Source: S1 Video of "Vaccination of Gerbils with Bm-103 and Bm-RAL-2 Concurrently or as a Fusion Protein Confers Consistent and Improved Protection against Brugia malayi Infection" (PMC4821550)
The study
The authors vaccinate Mongolian gerbils with recombinant proteins of the filarial nematode Brugia malayi (Bm-103 and Bm-RAL-2, alone or combined), with alum as adjuvant, and test the effect on a later infection. They also culture infective third-stage larvae (L3) with gerbil serum and immune cells in vitro.

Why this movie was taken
It is the control condition of the in vitro larval assay. B. malayi L3 (the long worms) are cultured with serum from gerbils injected with alum only, plus peritoneal exudate cells (PEC) from unvaccinated gerbils. In the assay, serum was diluted 1:20, with 20 L3 and 200,000 PEC; larvae were scored at 48 h by motility and morphology. Single panel, apparently transmitted light; no fluorescent marker is described. The time of filming, frame interval and magnification are not stated; the printed bar reads only "100 pixel".

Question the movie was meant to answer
With control serum and PEC, do the larvae move, what does their body look like, and how are the cells placed relative to them?

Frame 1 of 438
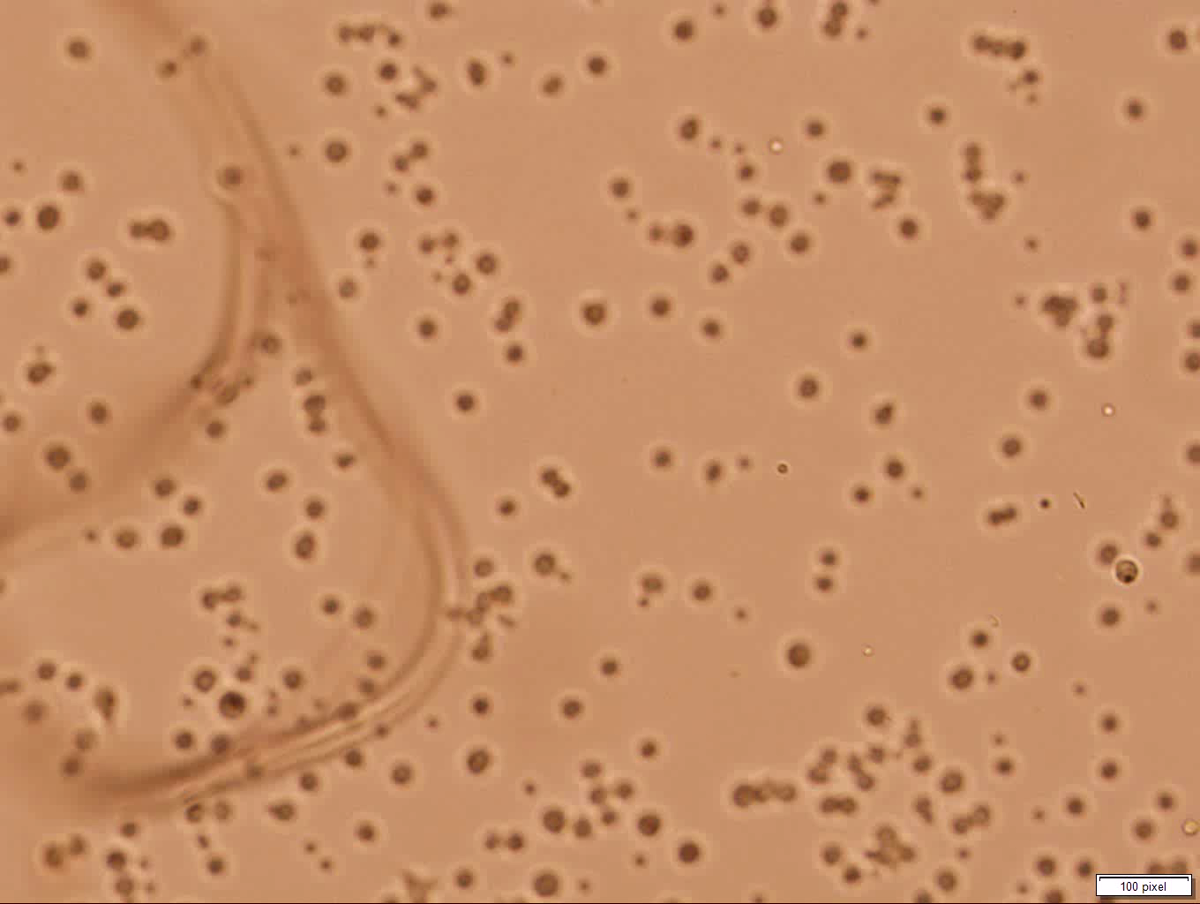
Brugia malayi L3 are the stage a mosquito delivers, and here they share a well with the host cells that would meet them. An L3 is a pressurised tube: a collagen-rich cuticle encloses fluid and tissue under tension, and longitudinal muscles bend the body against that pressure, so a smooth, changing curve is a sign of working nerve and muscle. Peritoneal exudate cells usually include macrophages, lymphocytes and granulocytes such as eosinophils, though unstained cells cannot be typed here. In other filarial systems, antibody or complement on the cuticle lets such cells attach through Fc and complement receptors and damage a worm too large to engulf. Serum from alum-only gerbils should lack vaccine-induced antibody, so this well tests what cells and control serum do on their own.

The larval body, possibly one looped worm or two overlapping, sweeps in broad, unkinked curves with an intact-looking outline, and parts of it rise out of the focal plane. Most exudate cells are rounded, lying singly or in small clumps across the well. Some lie along the larva, notably at its outer bend, but they form no sheath, and overlap alone could explain the contact. Motility cannot be judged from one frame.

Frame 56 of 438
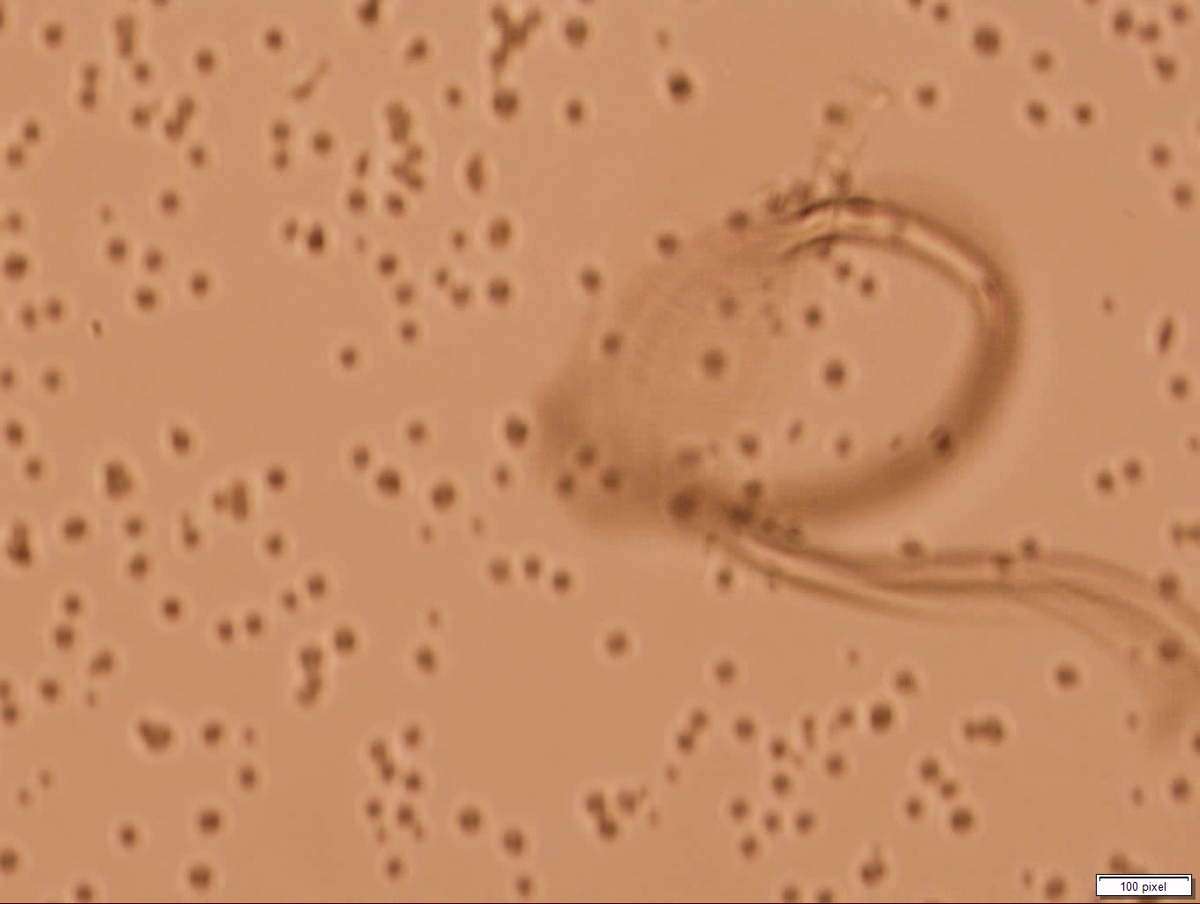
The larva is vigorously motile, which answers the question the first frame left open. While the surrounding exudate cells hold their places, its body goes from a broad sweep to a tight coil with an extended end, and then withdraws almost out of view. The force therefore comes from the worm's own muscle rather than from fluid flow. The field is then shifted to follow it, so the cells' streaking and new positions are not migration. The larva now bends into a wide loop, partly out of focus, with its outline doubled by speed. Probably its dorsal and ventral muscles contract in alternation against a still-pressurised body.

The cell clump at the earlier outer bend stayed behind when the worm left, so that contact was overlap or weak touch, not firm adhesion. Cells and a pale wisp now lie beside the loop's outer edge; the wisp could be debris or material carried by the worm. No cell sheath restrains the larva, as expected if control serum promotes little attachment.

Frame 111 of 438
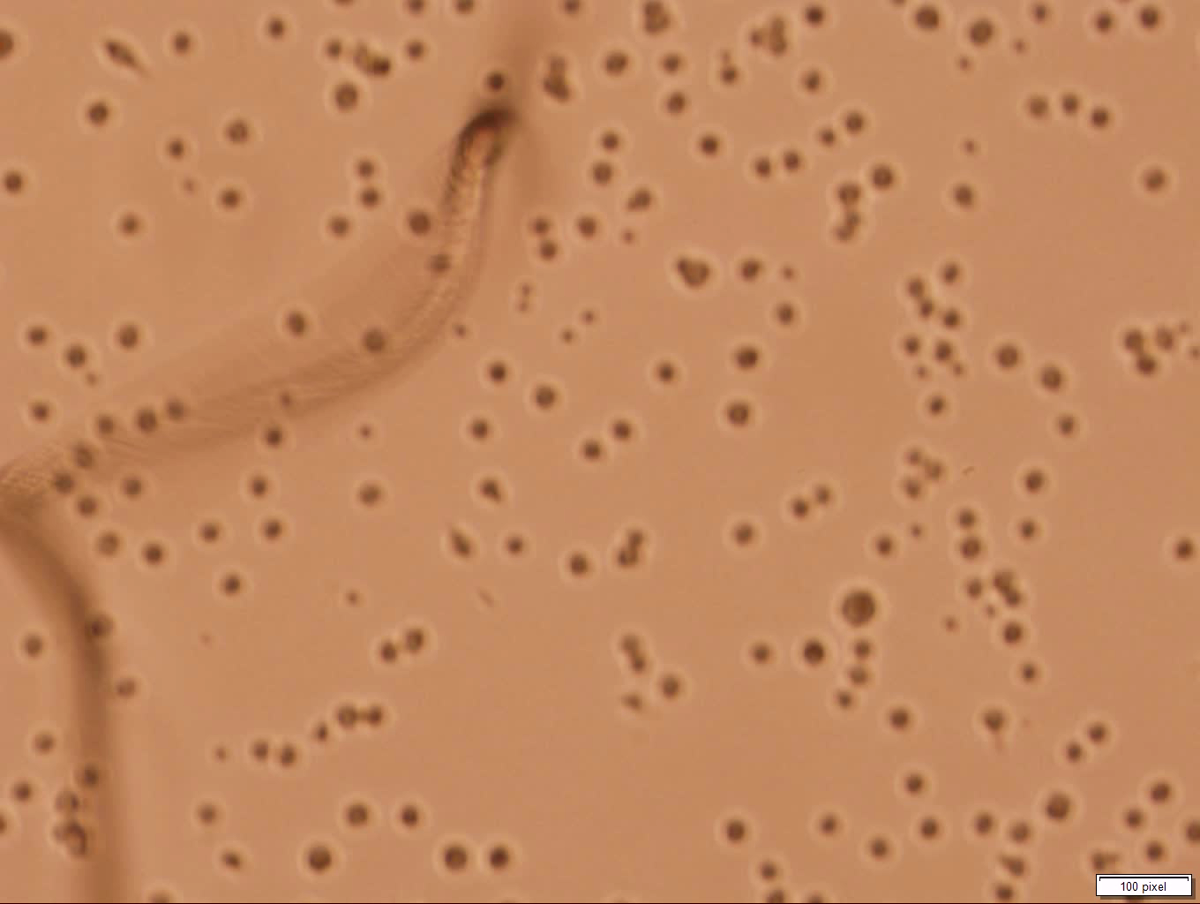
The larva keeps up vigorous whole-body bending. Its loop opens into an arch, its ends whip past each other, and it pulls away across the well while the exudate cells stay put. The view then chases it twice, so the streaked cells are not migrating. When it is found again it is nearly straight along much of its length, then bends into a tight elbow with a curved, steeply lifting section. Curves that form, relax and re-form in different shapes imply working muscle on both sides of the body, with enough internal pressure to restore it. Where the body is in focus, its outline is smooth and its granular interior looks intact.

The row of cells at the loop's outer edge stayed behind as the larva left, so they were not firmly attached. Cells now seen over the body are sharp where the larva is blurred, which suggests they lie at another depth. The pale wisp is no longer seen there, so it was probably loose or carried off. The rounded cells do not gather around the larva, consistent with weak targeting by control serum.

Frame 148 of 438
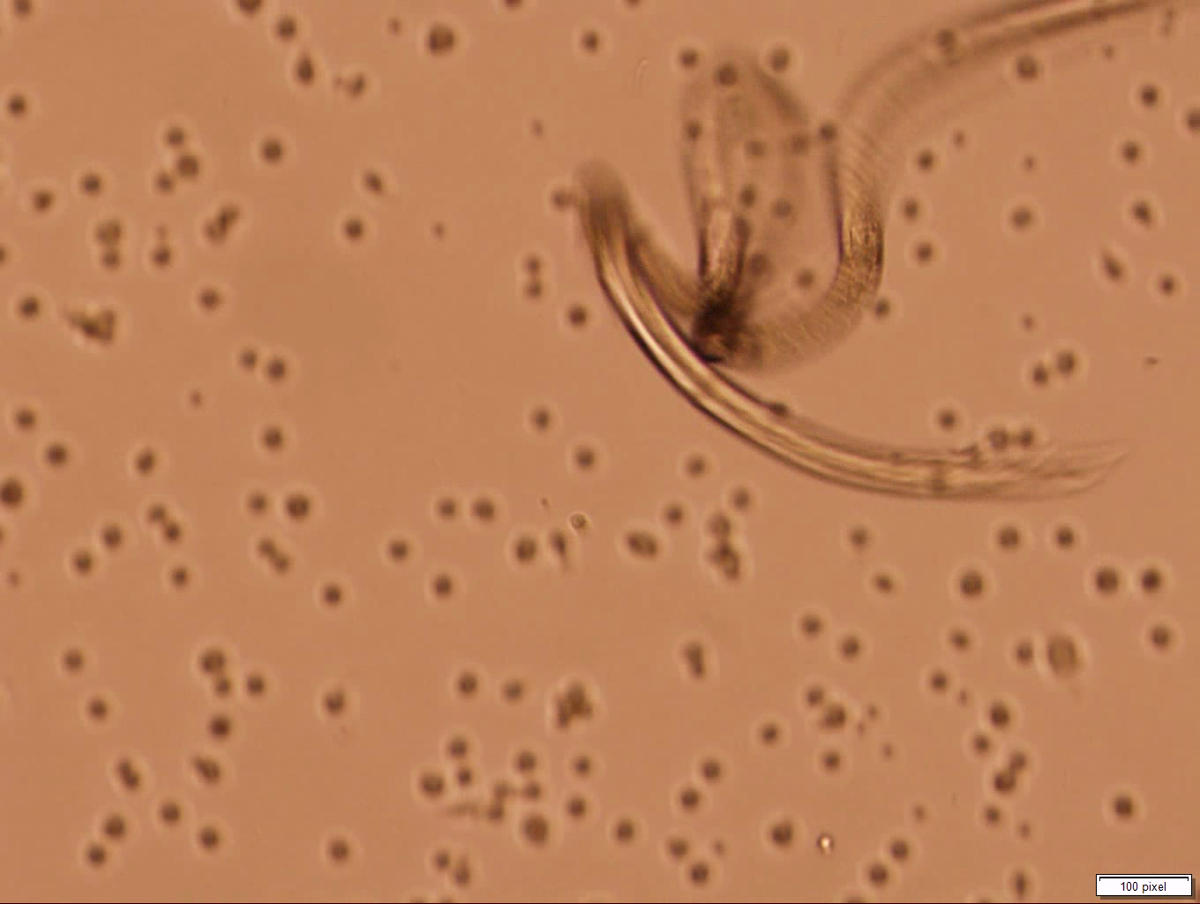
The larva now bends at several points along its body at once, so its neuromuscular control is still working in separate regions. It passes through a zigzag with sharp, dark elbows, relaxes into a smooth S, and then folds into a compact coil with one tapered end swung out in a long arc. Because the elbows straighten again without leaving a kink, they are probably tight muscular flexures, seen partly end-on where the body tilts through the focal depth, rather than cuticle collapse. The fine lengthwise lines in the focused arc probably reflect internal organs and body-wall layers that remain in order. The free end's splayed outline fits rapid flicking, not fraying.

The exudate cells keep their mutual spacing as the view is moved after the worm, so they are neither migrating toward it nor being swept along in bulk. A small dark body on the arc's inner edge could be an attached cell or an overlap, but most of the surface is bare, again giving no sign of effective cell attack in control serum.

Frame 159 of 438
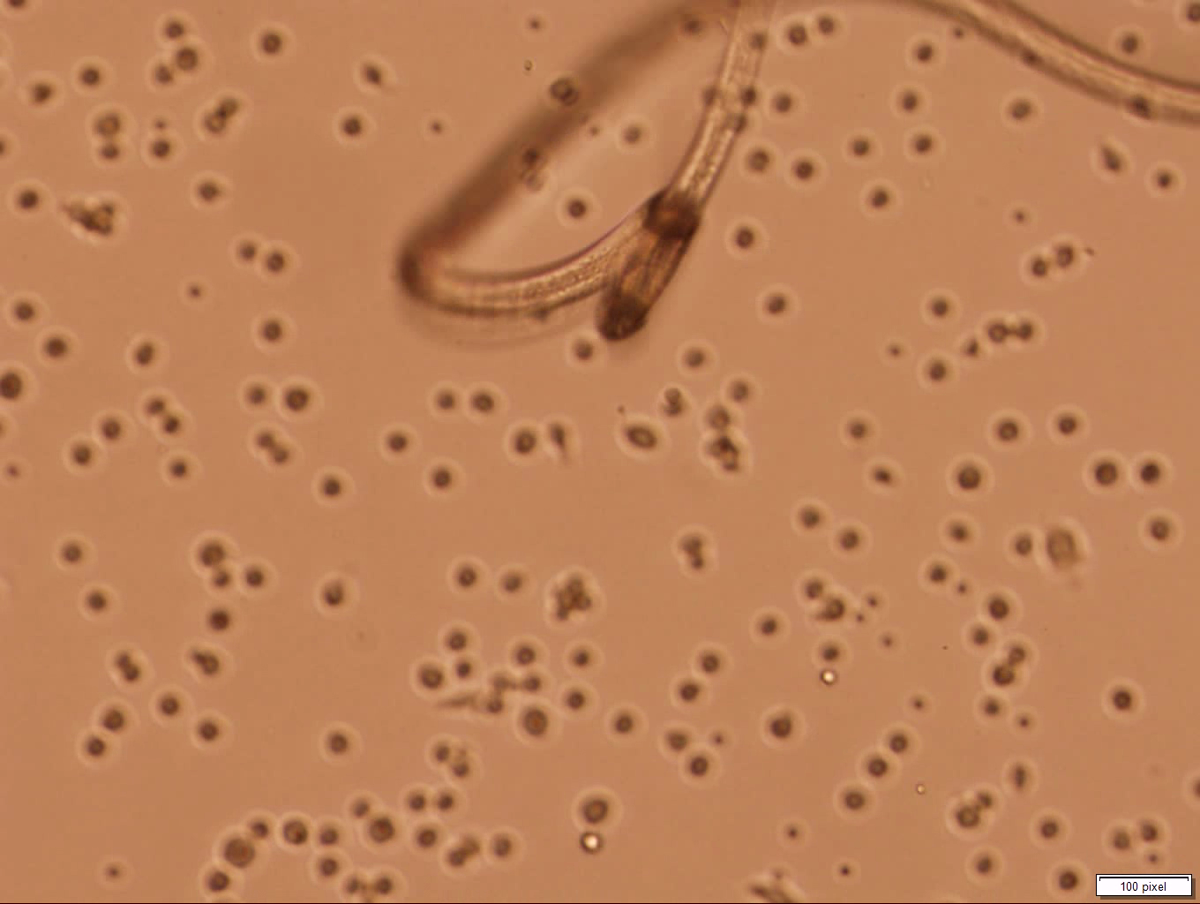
The larva winds one end region into a tight ring, a few body widths across, and then releases it. This suggests the muscle on one side can shorten strongly while the opposite side yields, and that internal pressure and the elastic cuticle help reopen the bend. The ring unwinds into smooth loops, a lash too fast to resolve follows, and the body reappears folded in a steep hairpin. Its dark elbows are probably body seen end-on or overlapping, since earlier ones left no kink. Slower postures thus alternate with rapid strokes, with no sign of fatigue or paralysis in this short stretch.

The small dark body on the arc's inner edge, which I left open as a possible attached cell, now lies free in its old place among its neighbours, so it was overlap. Cells the worm swept across also keep their spacing, probably because they are settled on the floor while it thrashes mostly above them. Lack of adhesion may therefore partly reflect limited contact, not only control serum.

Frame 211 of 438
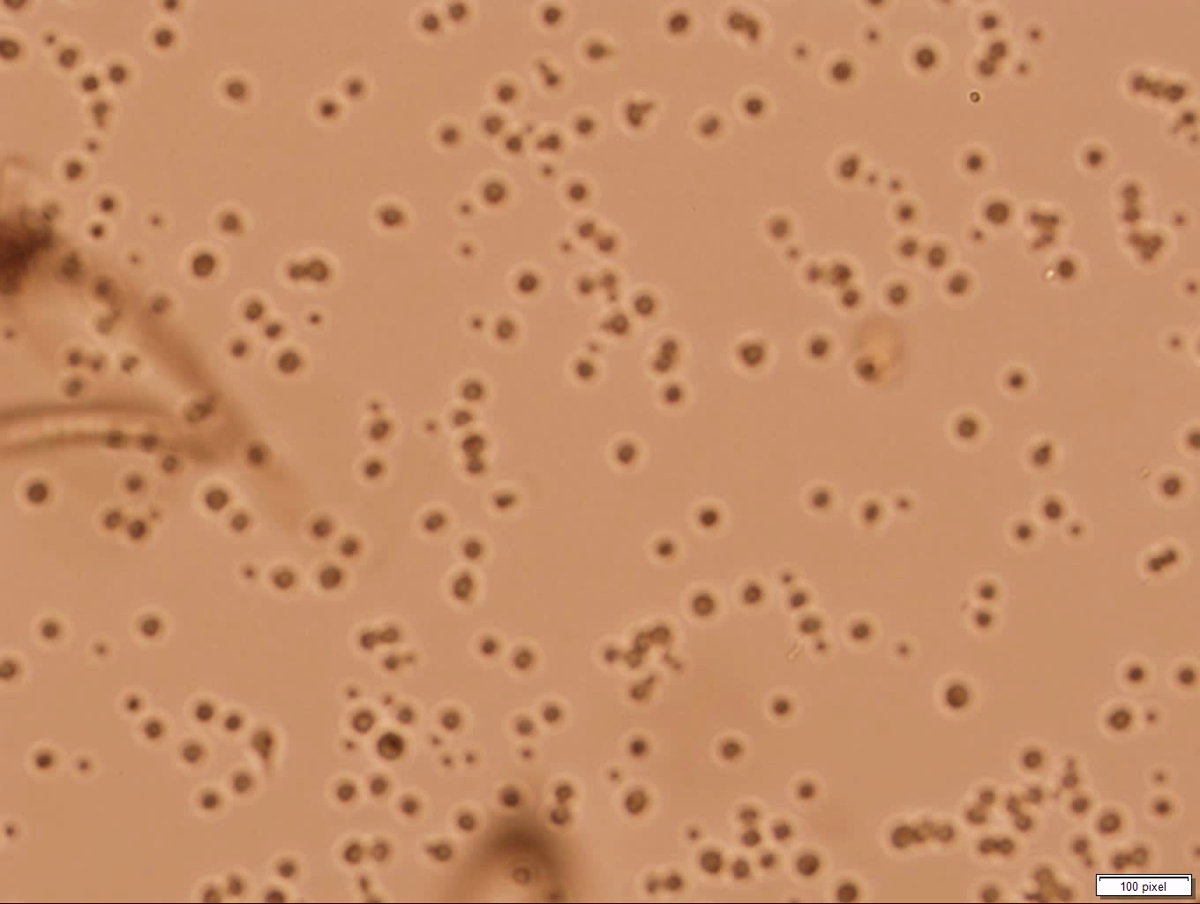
More than one larva is probably active here: several separate body stretches cross the well at once, with two tapered ends and a further loop in view together. The single-worm reading of my earlier notes is therefore no longer safe, since postures seen before and after the view shifts may belong to different individuals. Scatter alone is not proof, because gerbil-recovered B. malayi L3 are about 65 to 75 times longer than wide (PMC4544663), so one larva of the width seen here could stretch across this view about twice. The hairpinned larva first pulls out of view, leaving the cells beneath it in their original pattern. Around the next cells, one body curls into a hook while a longer stretch lashes sideways, its outline doubled although neighbouring cells stay sharp. Only parts of bodies now remain, a folded one and a blurred, rising tip.

Cells cross the larvae in rows but stay sharp where the body blurs, so they are probably settled cells seen through translucent worms rather than attached. The denser cells here are the same groups that lay around the larva at the start, including the clump at its outer bend, so the view has come back to them and nothing has been recruited. Most have kept their places; a minority, mainly small ones, have shifted, perhaps stirred by passing worms. Still no sheath forms, though this fits limited contact as well as control serum.

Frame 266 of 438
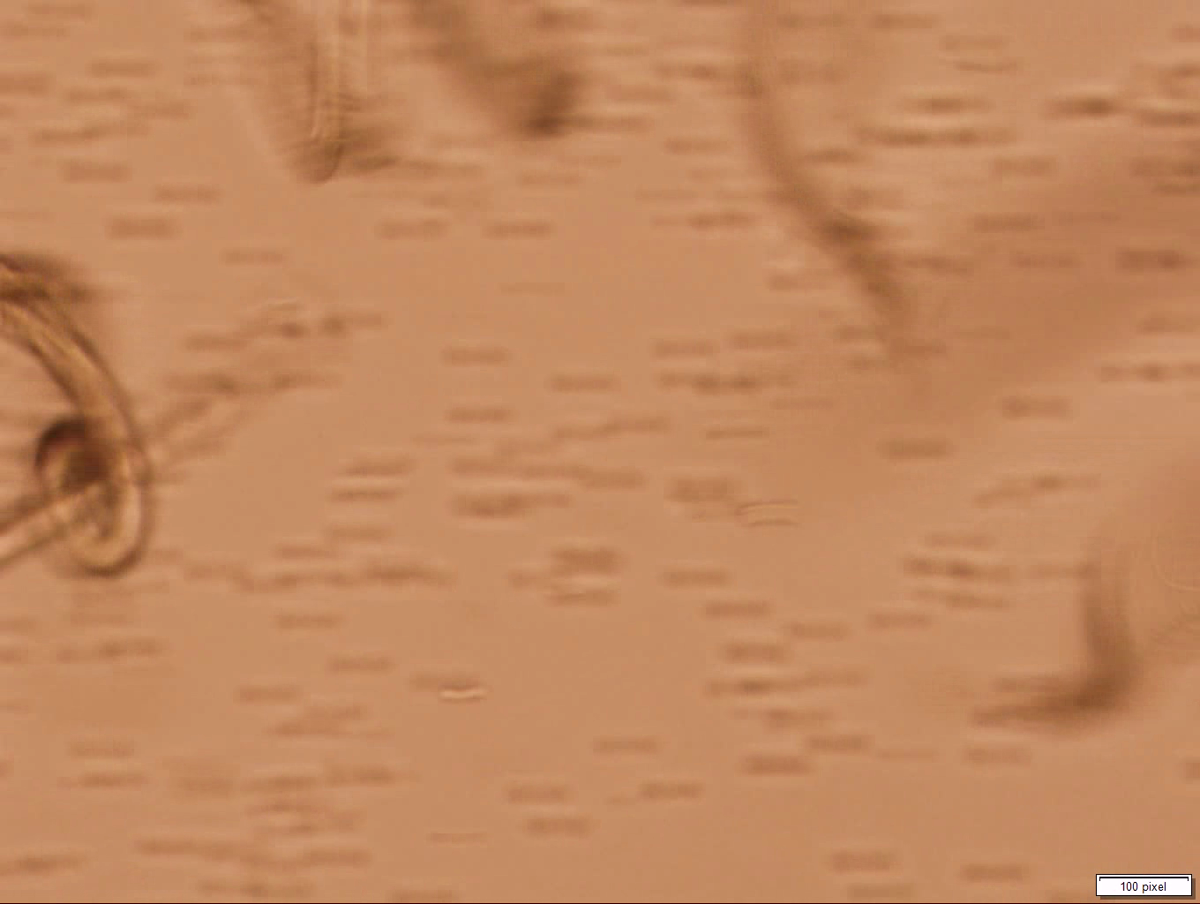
At least two larvae now appear to be thrashing independently, which strengthens the revised reading of more than one worm. At the end of the interval a tapered end and a sharply bent end are in view together, while a faint lashing streak leaves a coil across the field. If that streak is an end, three ends are visible and one L3 has only two. The scatter of the coil and further body parts adds less, because a single L3 is longer than the view is wide. Postures differ along and between these bodies at the same moment, so bending is probably set locally by each worm's own nerve and muscle. One body straightens into a long diagonal, relaxes into a shallow curve, and a body is then seen thrown into a steep S, so flexibility persists.

The larvae also range through the depth of the medium: one becomes a broad, defocused band above cells that stay sharp. A compact cell cluster keeps its arrangement after a larval tip passes over it, again fitting cells settled below the worms. The final parallel cell streaks come from moving the view. No cell coat is visible, but this depth gap limits what that says about control serum.

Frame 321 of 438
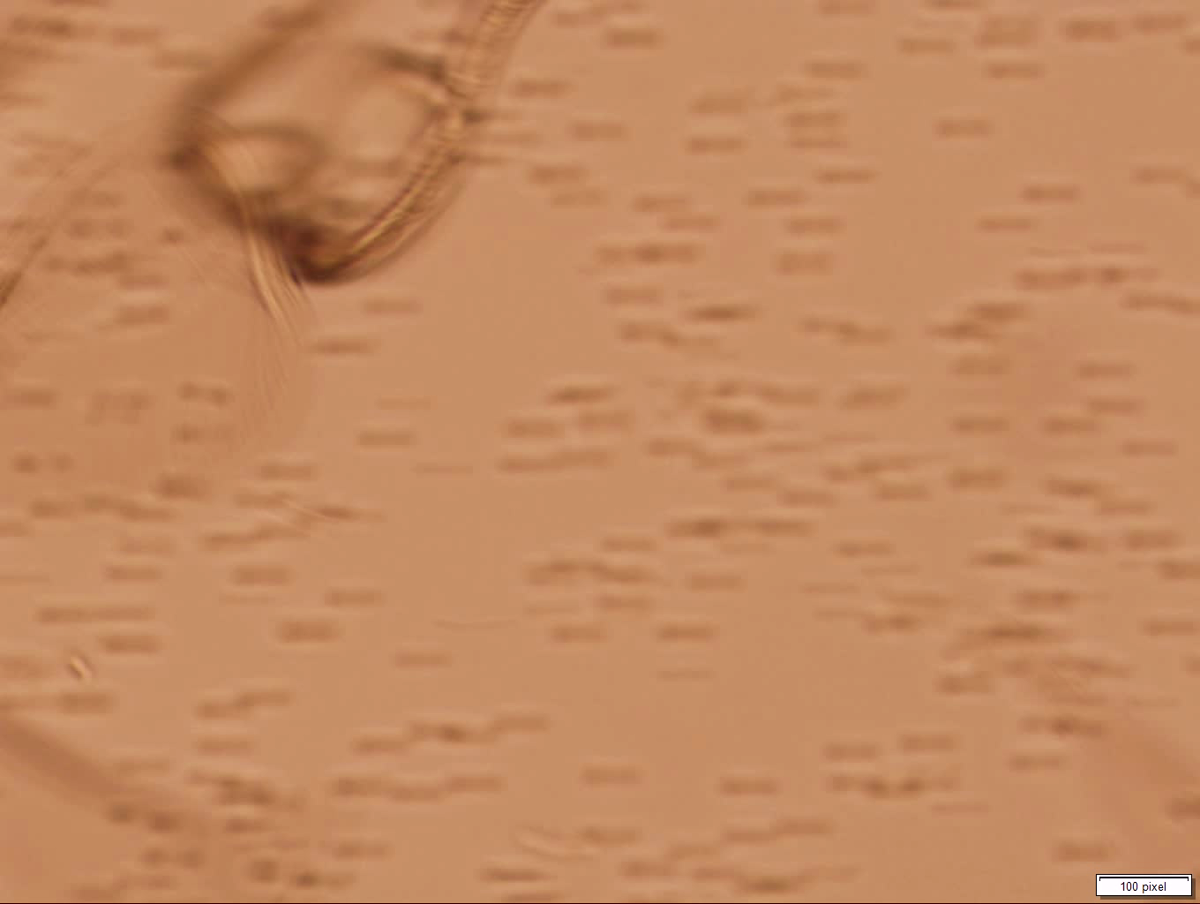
At least two larvae are active, since three tapered ends cross one view early in the interval, and the worms then spend most of it swimming above the exudate cells, which probably limits their contact. Where the settled cells are sharp, the worms cross over them as broad, defocused bands that pass from U-bend to long arc to hook. A dark spot where one band turns is probably body tilted steeply along the line of sight, so bending is three-dimensional. The current larva folds into a tight loop while a slender end whips too fast to resolve, so vigour persists.

The same cell groups, including a loose central cluster, reappear in unchanged arrangement after bodies pass over them, which argues against both attachment and dragging. Their varied sizes fit a mixed exudate; one angular cell keeps its shape and neighbours and may be a macrophage spread on the floor. Most stay rounded, with no visible convergence on the worms. The absence of a coat still fits control serum, but cannot separate weak opsonisation from lack of contact. Low attachment may also be the baseline: without serum, gerbil peritoneal cells attached to only about 6% of live B. malayi L3 and 17% of heat-killed ones (PMC7788973), so swimming need not be the main reason.

